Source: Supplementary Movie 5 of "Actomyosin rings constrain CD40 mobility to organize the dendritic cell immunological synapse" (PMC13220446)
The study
The authors grow dendritic cells from mouse bone marrow, mature them with LPS, and let them settle on coated glass that imitates contact with a T cell. They test how the receptor CD40 is arranged at this contact (the immunological synapse) and whether the actin cytoskeleton plays a part.

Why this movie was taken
It is part of the description of actin behaviour at the contact. One living, LPS-matured mouse dendritic cell expresses LifeAct-eGFP (greyscale), a fluorescent label for actin filaments. The glass is coated with anti-MHCII antibody plus CD40L, the ligand of CD40; no drug treatment is mentioned. Imaging is by TIRF microscopy, which shows only the thin layer of the cell next to the glass. Single panel, one frame per second, printed clock from 0 to 180 s. Scale bar 10 µm.

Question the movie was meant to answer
Does the actin next to the glass move over time and, if so, in what direction and how fast in different parts of the contact?

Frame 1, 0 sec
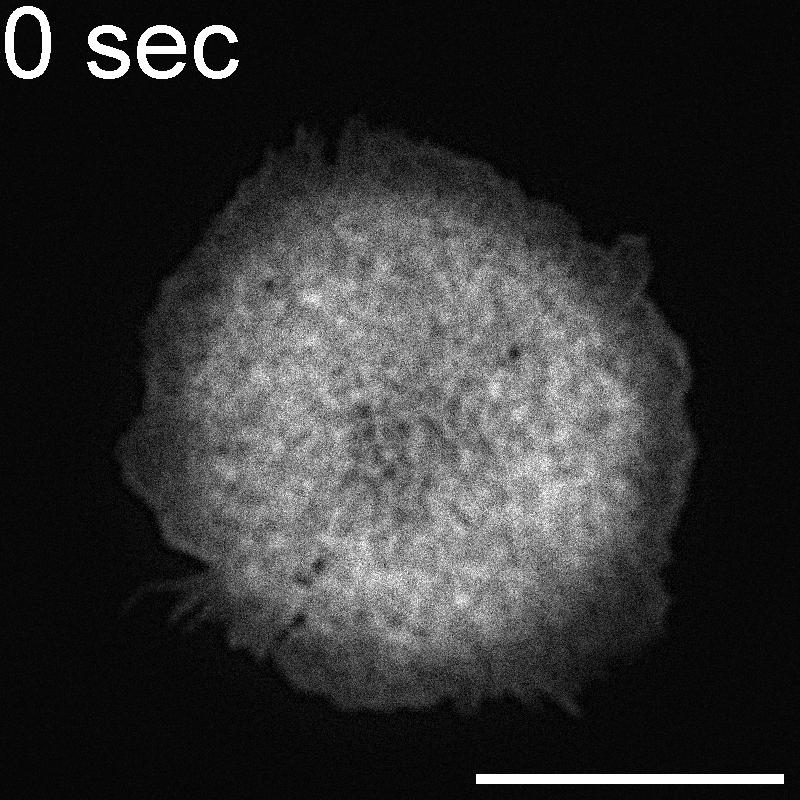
A mature dendritic cell has spread on glass that stands in for a T cell: anti-MHCII antibody grips the molecules that present antigen, and CD40L engages CD40, the receptor through which T cells normally license dendritic cells. LifeAct-eGFP marks the actin filaments in the thin cortical layer facing this contact. In T and B cell synapses, actin polymerises at the edge and flows inward, helped by myosin contraction, and can carry receptors with it; whether the dendritic cell does the same is what the next three minutes can test.

The cell is already well spread, roughly 18 µm across and nearly round, so the early phase of attachment is over. Its rim is a thin, dimmer lamellipodium with ruffled lobes, short spikes and a few filopodia-like fibres or retraction fibres at one flank. Inside lies a broad, mottled actin meshwork, strongest in a wide ring and somewhat weaker at the centre, where small gaps open among fine strands. This is not the emptied centre typical of many T cell synapses. The dimmer rim may reflect a thinner actin layer and less free LifeAct there, since the probe also contributes a diffuse cytosolic signal. A single frame cannot show flow; the bright patches and dark gaps are the landmarks to follow.

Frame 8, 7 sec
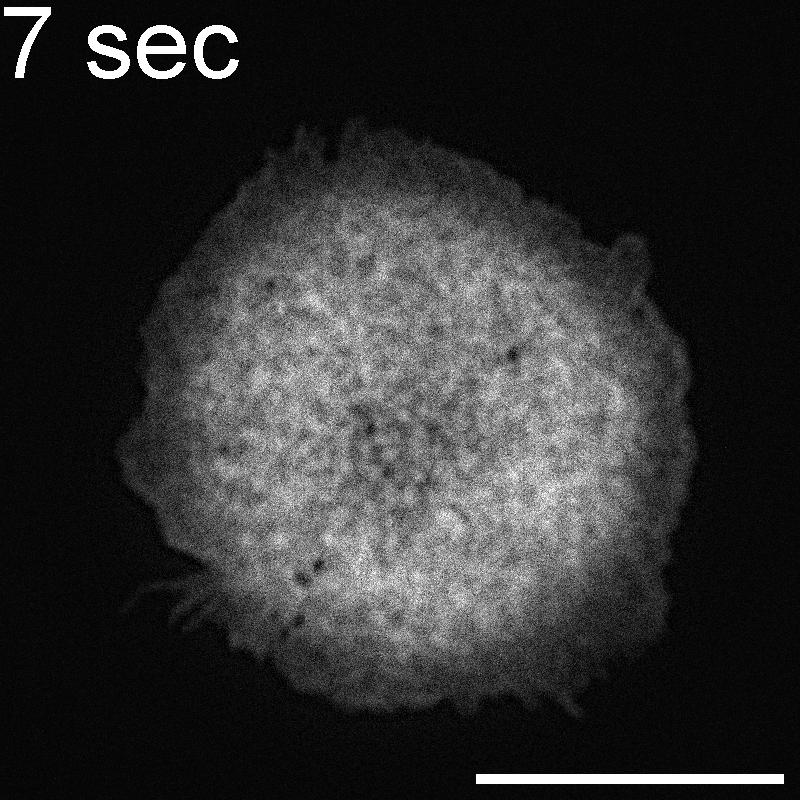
The dendritic cell is running an inward actin flow beneath a footprint that holds still. Over seven seconds the lamellipodial edge, its spikes and the flank fibres keep almost the same outline, yet the fine actin texture just behind the edge slides toward the centre at about 0.8 µm/min, and the ring behind it at about 0.5 µm/min. That amounts to only 0.06 to 0.1 µm here, too little to catch the eye. A steady edge over a retreating network implies that filaments are added at the rim about as fast as they leave. Polymerisation pushing against the membrane and myosin pulling from within could both contribute; neither is labelled.

At the centre the flow is slower, and local change dominates: fine strands shift and re-form from second to second, and one gap gives way to a neighbouring one before staying put. Slight changes in membrane height could add to this in TIRF. The sharp dark holes outside the centre do not travel with the network, so they may be fixed sites that exclude actin, such as poorly attached membrane, past which the cortex slides.

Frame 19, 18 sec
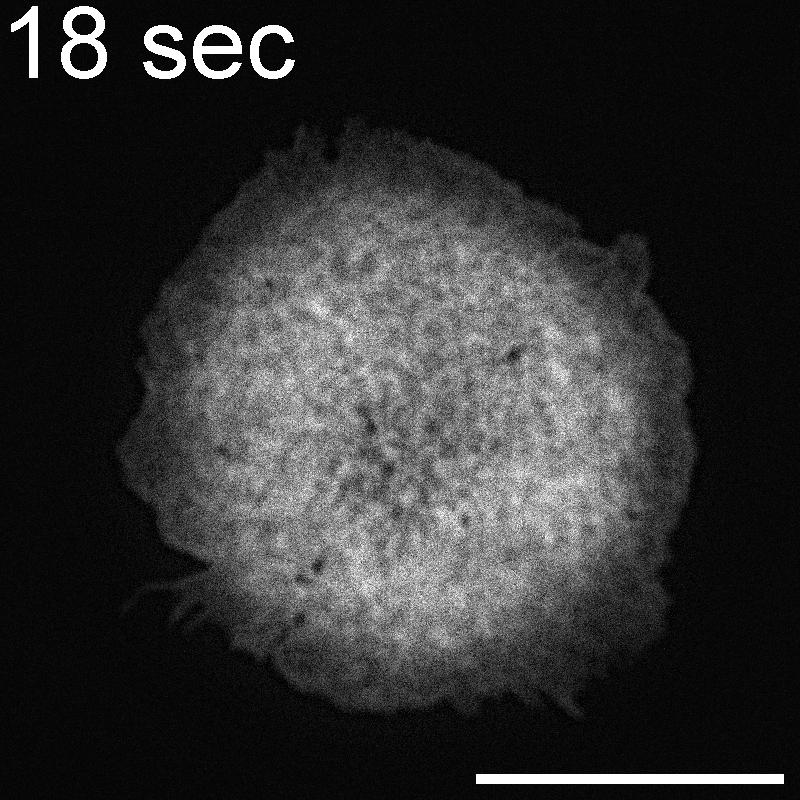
The dendritic cell's central cortex is redistributing its gaps while actin keeps arriving from the rim. Several gaps near the middle deepen over these eleven seconds and one draws out into a short slit, but others fill, so the centre as a whole loses no actin relative to the ring. A bright curved actin patch at the border of this zone edges about 0.1 µm toward the centre as it fades by 12 to 13 s, part of which may be uneven fading, and leaves a small dark gap by 14 to 18 s. Local severing and depolymerisation probably open such gaps, although contraction pulling strands apart or membrane lifting from the glass could look similar.

Farther out, the network keeps sliding inward all round the cell, at about 0.8 µm/min near the edge, 0.6 in the ring and 0.4 closer in, so it is braking as it nears the centre. The outer holes stay in place within this stream, supporting fixed actin-poor sites. The lamellipodial outline holds, so rim assembly still balances the inward loss.

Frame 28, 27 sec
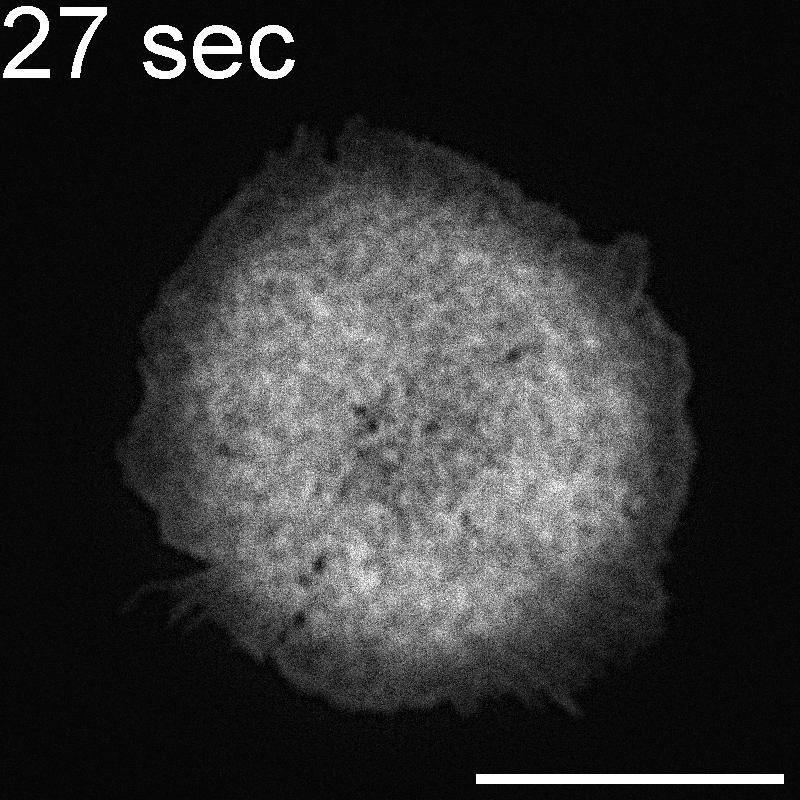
The central cortex is partly refilling, so its openness fluctuates rather than clearing steadily. Several gaps just below the slit stay open until about 22 s, then become shallower as fine strands cross them, and the total gap area falls by about a fifth. The slit itself persists but resolves into two neighbouring holes. New polymerisation or strands sliding together could both close gaps; the few-second timescale fits rapid filament turnover.

Actin also gains strength in the ring on the side of the flank fibres, where a bright patch grows and shifts about 0.08 µm toward the centre between 20 and 27 s. That pace, about 0.7 µm/min, matches the inward drift of the surrounding network, so the patch is probably carried by the flow while filaments are also added to it. Nearby, small actin-poor holes near the rim become more distinct and line up roughly radially, while the other outer holes stay anchored. The lamellipodial outline still holds, so this flow is not drawing the edge back.

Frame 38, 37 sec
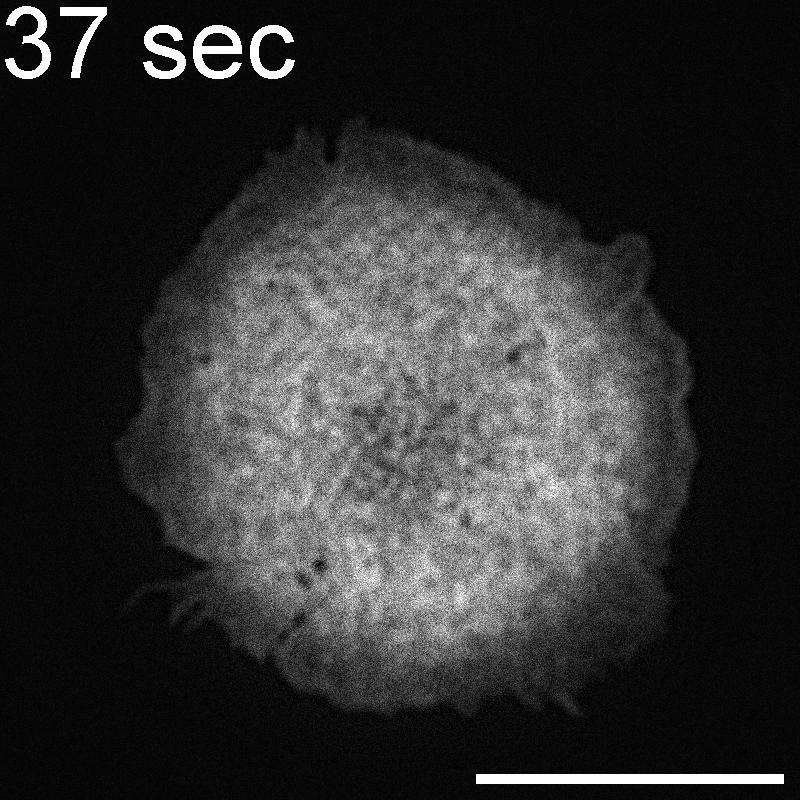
The central cortex is loosening again, as a finer mesh spread over a wider area. The pair of holes left from the slit stays distinct until about 30 s, then fills in, while many smaller gaps and short strands appear beside and below it. Actin-poor territory has moved without any single hole travelling, which favours local filament assembly and loss here, where the inward flow has slowed to a few tenths of a µm/min at most.

From about 32 s a straight actin fibre roughly 2 µm long becomes distinct on the flank-fibre side of this zone, pointing toward the centre. Probably filaments are being bundled or pulled taut there, perhaps by myosin, which is not labelled. A curved strand running roughly parallel to the rim also sharpens in the opposite ring and, for now, holds its place.

Elsewhere the ring keeps moving. The bright patch nearest the flank fibres advances about 0.15 µm farther inward by 33 s before it loses its shape, which strengthens its case as actin carried by flow. The main outer holes stay put as the network passes them, and the lamellipodial outline remains stable.

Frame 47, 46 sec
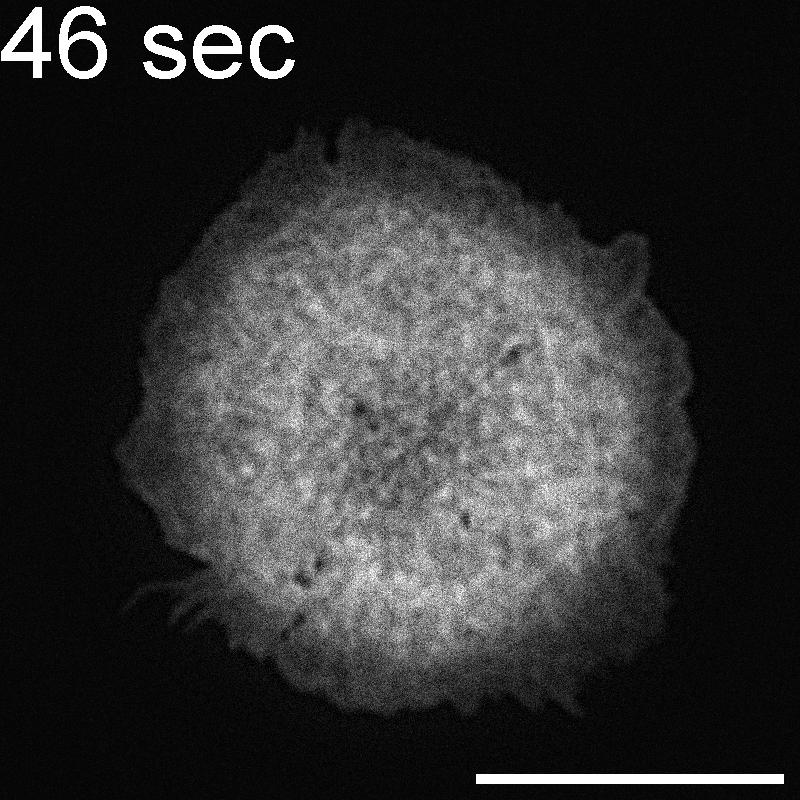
The central cortex stays loose, and its filaments are reorganised rather than cleared. The straight fibre remains distinct until about 40 s, then loses definition within a few seconds, giving it a visible lifetime of roughly 10 s. It was a transient bundle, not a stable stress fibre, and probably dispersed by unbundling or depolymerisation, although tilting out of the TIRF layer could look similar. From about 42 s, one gap at the edge of the central zone deepens while several finer gaps beside it become shallower, again favouring local assembly and loss.

The outer holes keep their positions but not their form: one between centre and rim stretches into a short slit by 44 to 46 s, and one near the opposite rim nearly fills. They are better read as anchored places where actin or membrane contact still varies.

The ring around them is visibly in transit. The curved strand that runs parallel to the rim shifts about 0.1 µm toward the centre over these nine seconds, close to the roughly 0.65 µm/min of the network around it. The lamellipodial outline holds, although actin just behind it retreats at nearly 1 µm/min.

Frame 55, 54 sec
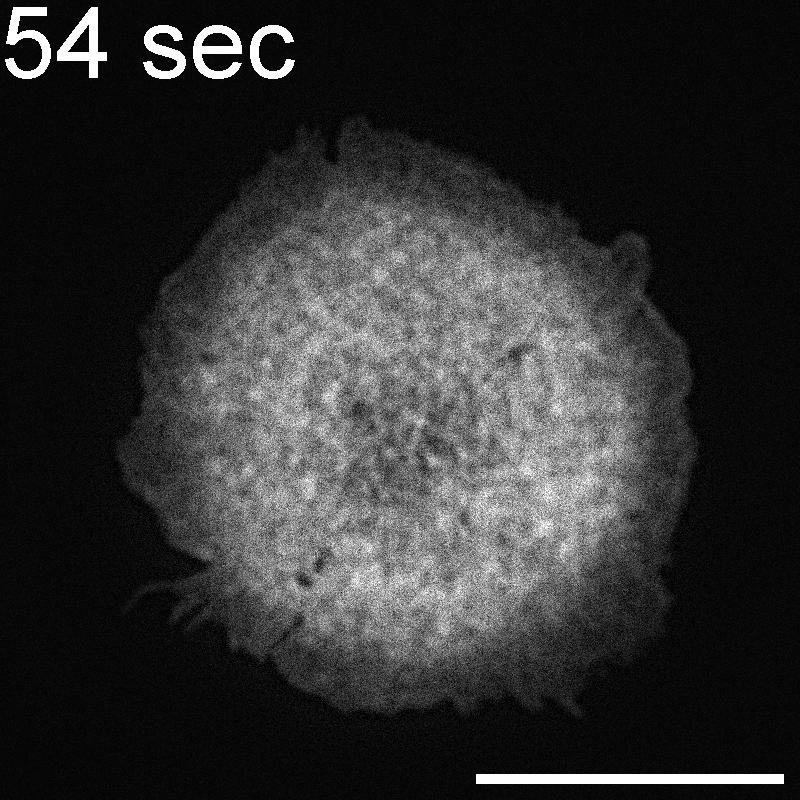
The central cortex is building new actin structures inside its own loose mesh, which points to local assembly more than delivery from the rim. Around 49 s a small curved strand appears on the flank opposite the paired central gaps. By 51 s it includes a compact bright spot beside a deepening gap, and by 54 s short strands and a dark slit occupy that site. The ring network does move inward, at about 0.6 µm/min, but it slows toward the centre and would cover under 0.1 µm in this interval, too little to supply the spot. Arp2/3-driven branching could form such a focus, as in other cells' cortical actin foci, but filaments gathering together or entering the TIRF layer could look similar.

The hole between centre and lower ring becomes shallower in place, and the anchored slit near the flank fibres narrows into a fine line toward the rim. One ruffled lobe of the lamellipodium changes from angular to narrower and rounded, suggesting local remodelling or folding, while the outline as a whole neither spreads nor retracts.

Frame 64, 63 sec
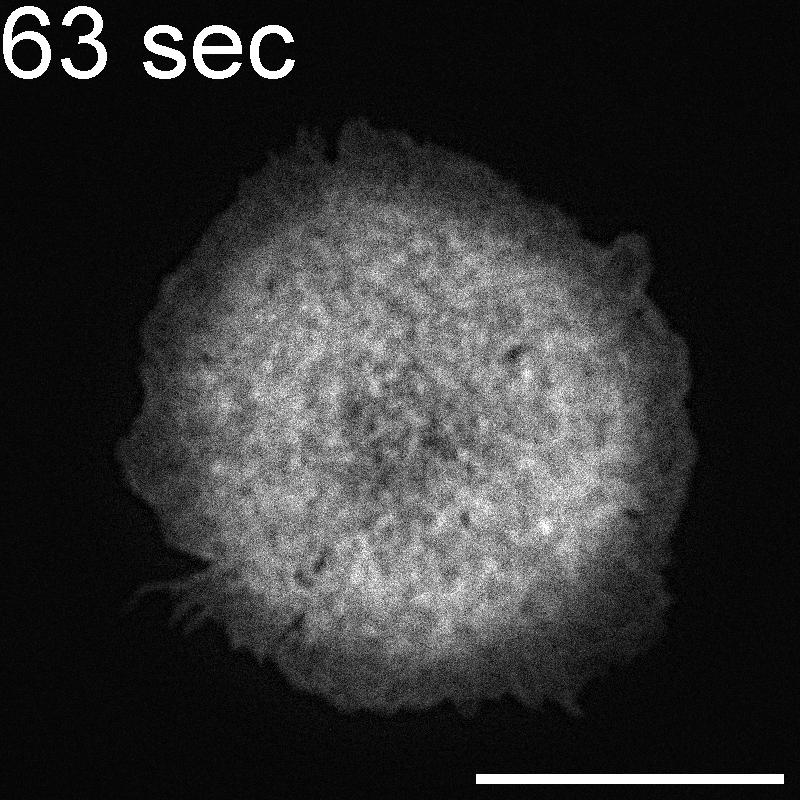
The central cortex keeps reassembling its mesh in place. The compact spot seen at 51 to 54 s gives way to short branching strands by about 57 to 58 s, and these are still shifting at 63 s. One neighbouring gap becomes shallow while the gap on the flank away from it stays open. A straight strand stands out near 60 s but is lost by 62 s, suggesting a bundle that forms and disperses within seconds, or briefly enters the TIRF layer.

In the outer contact, actin partly refills the hole nearest the flank fibres from about 58 s, leaving a faint rimmed outline. The elongated hole on the opposite side shortens to a compact pit, with a brighter actin patch beside it at 63 s. Another patch in the ring brightens while shifting hardly at all, although the network around it averages about 0.6 µm/min inward, so it is probably growing by local assembly at a spot that is briefly held. A small actin-poor spot also opens at the ring's outer border and persists. The lamellipodial outline holds while the actin behind it continues to flow inward.

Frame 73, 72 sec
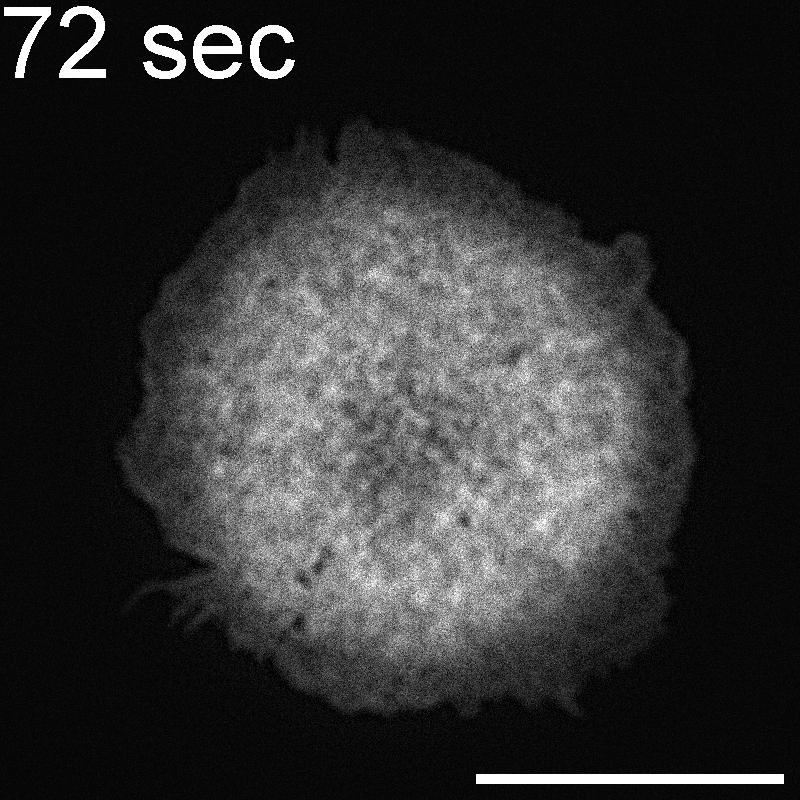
The dendritic cell keeps its central cortex loose by continuously reorganising it, and now briefly aligns some of its filaments. By 69 to 70 s, several short, roughly parallel strands cross the edge of the central zone nearest the long-lived bright patch. By 72 s they are less distinct. Myosin tension or crosslinking could align filaments this way, as could inward-moving actin piling against a centre where movement nearly stops.

That bright patch is a useful test of flow. It slides about 0.1 µm straight toward the centre between 63 and 72 s, with almost no sideways shift, while becoming more diffuse. Its speed, roughly 0.6 to 0.7 µm/min, is that of the surrounding ring, and slower than the roughly 2 µm/min measured for actin in the T cell lamella (PMC4956410).

Near the flank fibres, the partly refilled hole becomes a compact dark pit again by 68 s, so that refilling was temporary, and a neighbour nearer the rim also deepens. The pit on the opposite side becomes shallower. These sites hold position while actin moves past. The lamellipodial outline still holds.

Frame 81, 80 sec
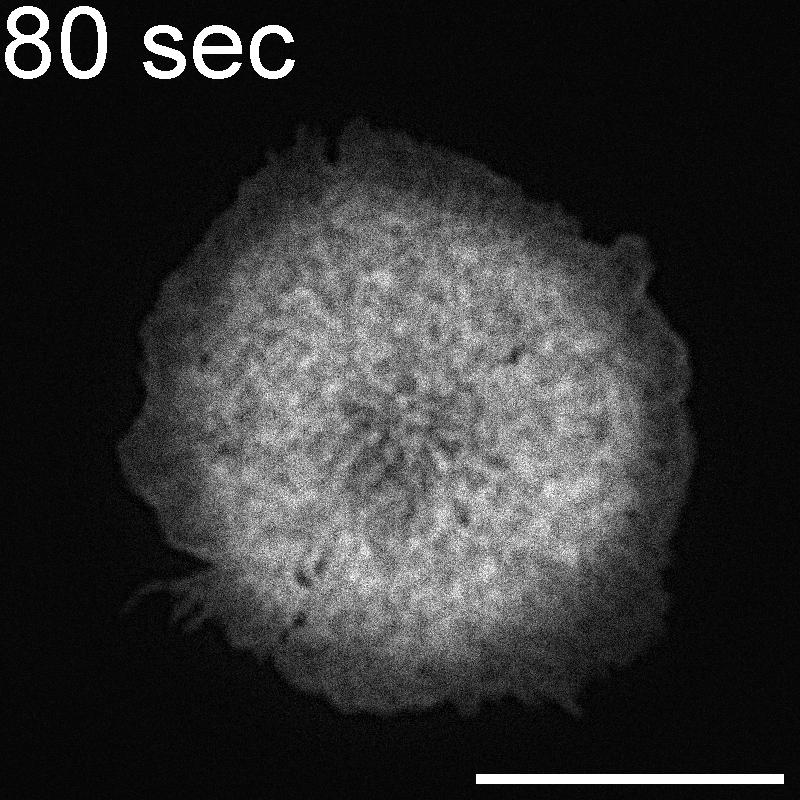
The dendritic cell's central cortex is now organising its loose mesh into a radial array. From about 75 s a dark slit lengthens from the middle toward the flank where the parallel strands appeared at 70 s, then shortens and breaks up by 79 to 80 s. Meanwhile, strands and narrow gaps on the flank-fibre side become distinct from about 77 s, so that by 80 s filaments on several sides point toward a common centre.

The array sits where the inward flow converges and stops: actin moves inward at about 0.95 µm/min near the edge and 0.6 through the ring, but shows no net radial drift in this central zone. Filaments dragged in from all sides could be combed into radial lines as they brake, and converging tension, probably from myosin, could do the same; local bundling remains possible. Because actin keeps entering without accumulating, filaments must be lost there, probably by disassembly or by leaving the TIRF layer. One of the anchored outer holes sharpens, while another becomes elongated in place. The lamellipodial outline holds.

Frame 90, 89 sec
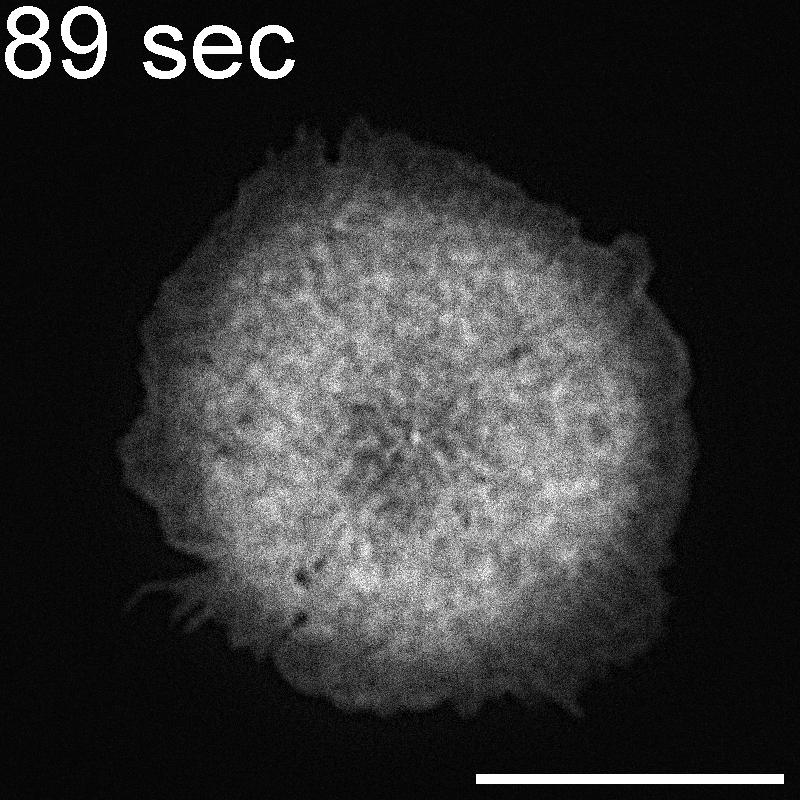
The dendritic cell keeps the radial array in its central cortex and now gathers actin into a compact focus at its hub. Strands on the flank-fibre side still converge at 82 to 84 s, then break into shorter pieces around rounder gaps by 86 s. A bright spot less than half a micrometre across emerges near the convergence point from about 86 s and keeps brightening to 89 s, with short strands pointing toward it. Such an aster-like arrangement could arise if myosin draws filaments together, or if Arp2/3 nucleates a local burst. The inward flow, about 0.6 µm/min in the ring, falls to near zero within 2 µm of the hub, so in these few seconds it cannot bring ring actin to the focus, which was probably built from nearby filaments.

The focus therefore forms where a contact-wide inward flow converges, without being its immediate product. In the lower ring, an actin patch brightens from about 86 s, while the gap between centre and ring becomes shallower by 88 to 89 s. The lamellipodial outline and anchored outer holes hold their positions.

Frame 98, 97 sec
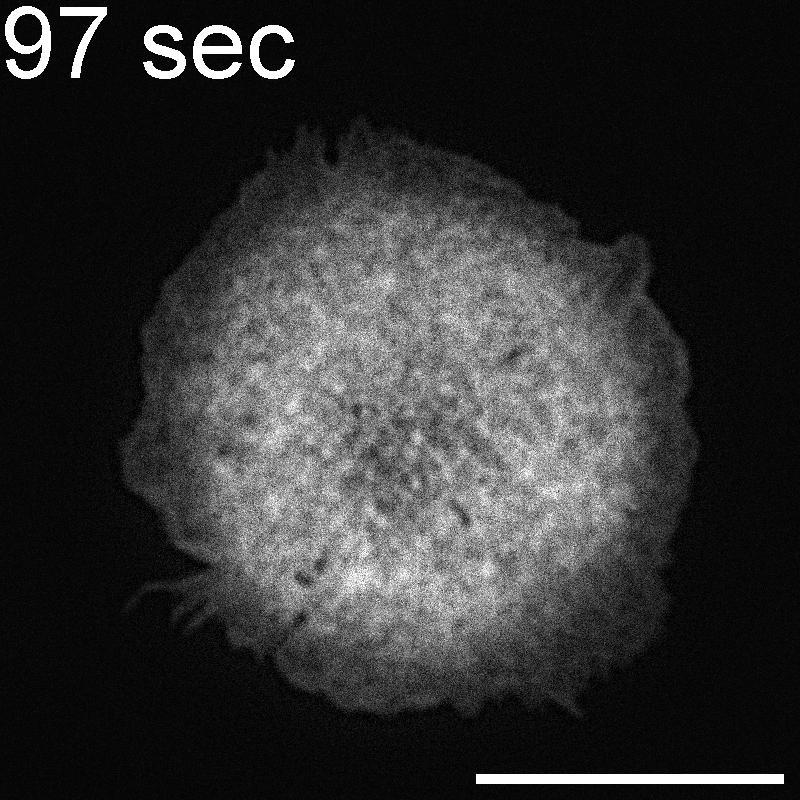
The dendritic cell keeps a centripetally organised central cortex while its actin focus passes its peak. The focus is brightest at 91 to 92 s and then dims slowly, still keeping about three quarters of its contrast at 97 s, with less than 0.05 µm of displacement. Filament turnover probably begins to outpace assembly there, though lifting out of the TIRF layer could look similar. Staying still is what the convergence point of an inward flow should do: actin farther out continues inward at about 0.6 µm/min in the ring and 0.9 near the edge. Small puncta and short strands now surround the focus, and narrow radial gaps lengthen on the side away from the flank fibres from about 94 s.

The gap between centre and lower ring, shallow at 89 s, reopens from 92 s as a slit about 1 µm long, lengthening mainly toward the centre. Several anchored outer holes are also elongated radially. They may be obstacles that part the inward-sliding network and leave wakes, but radial tension could stretch them too. The lamellipodial outline holds.

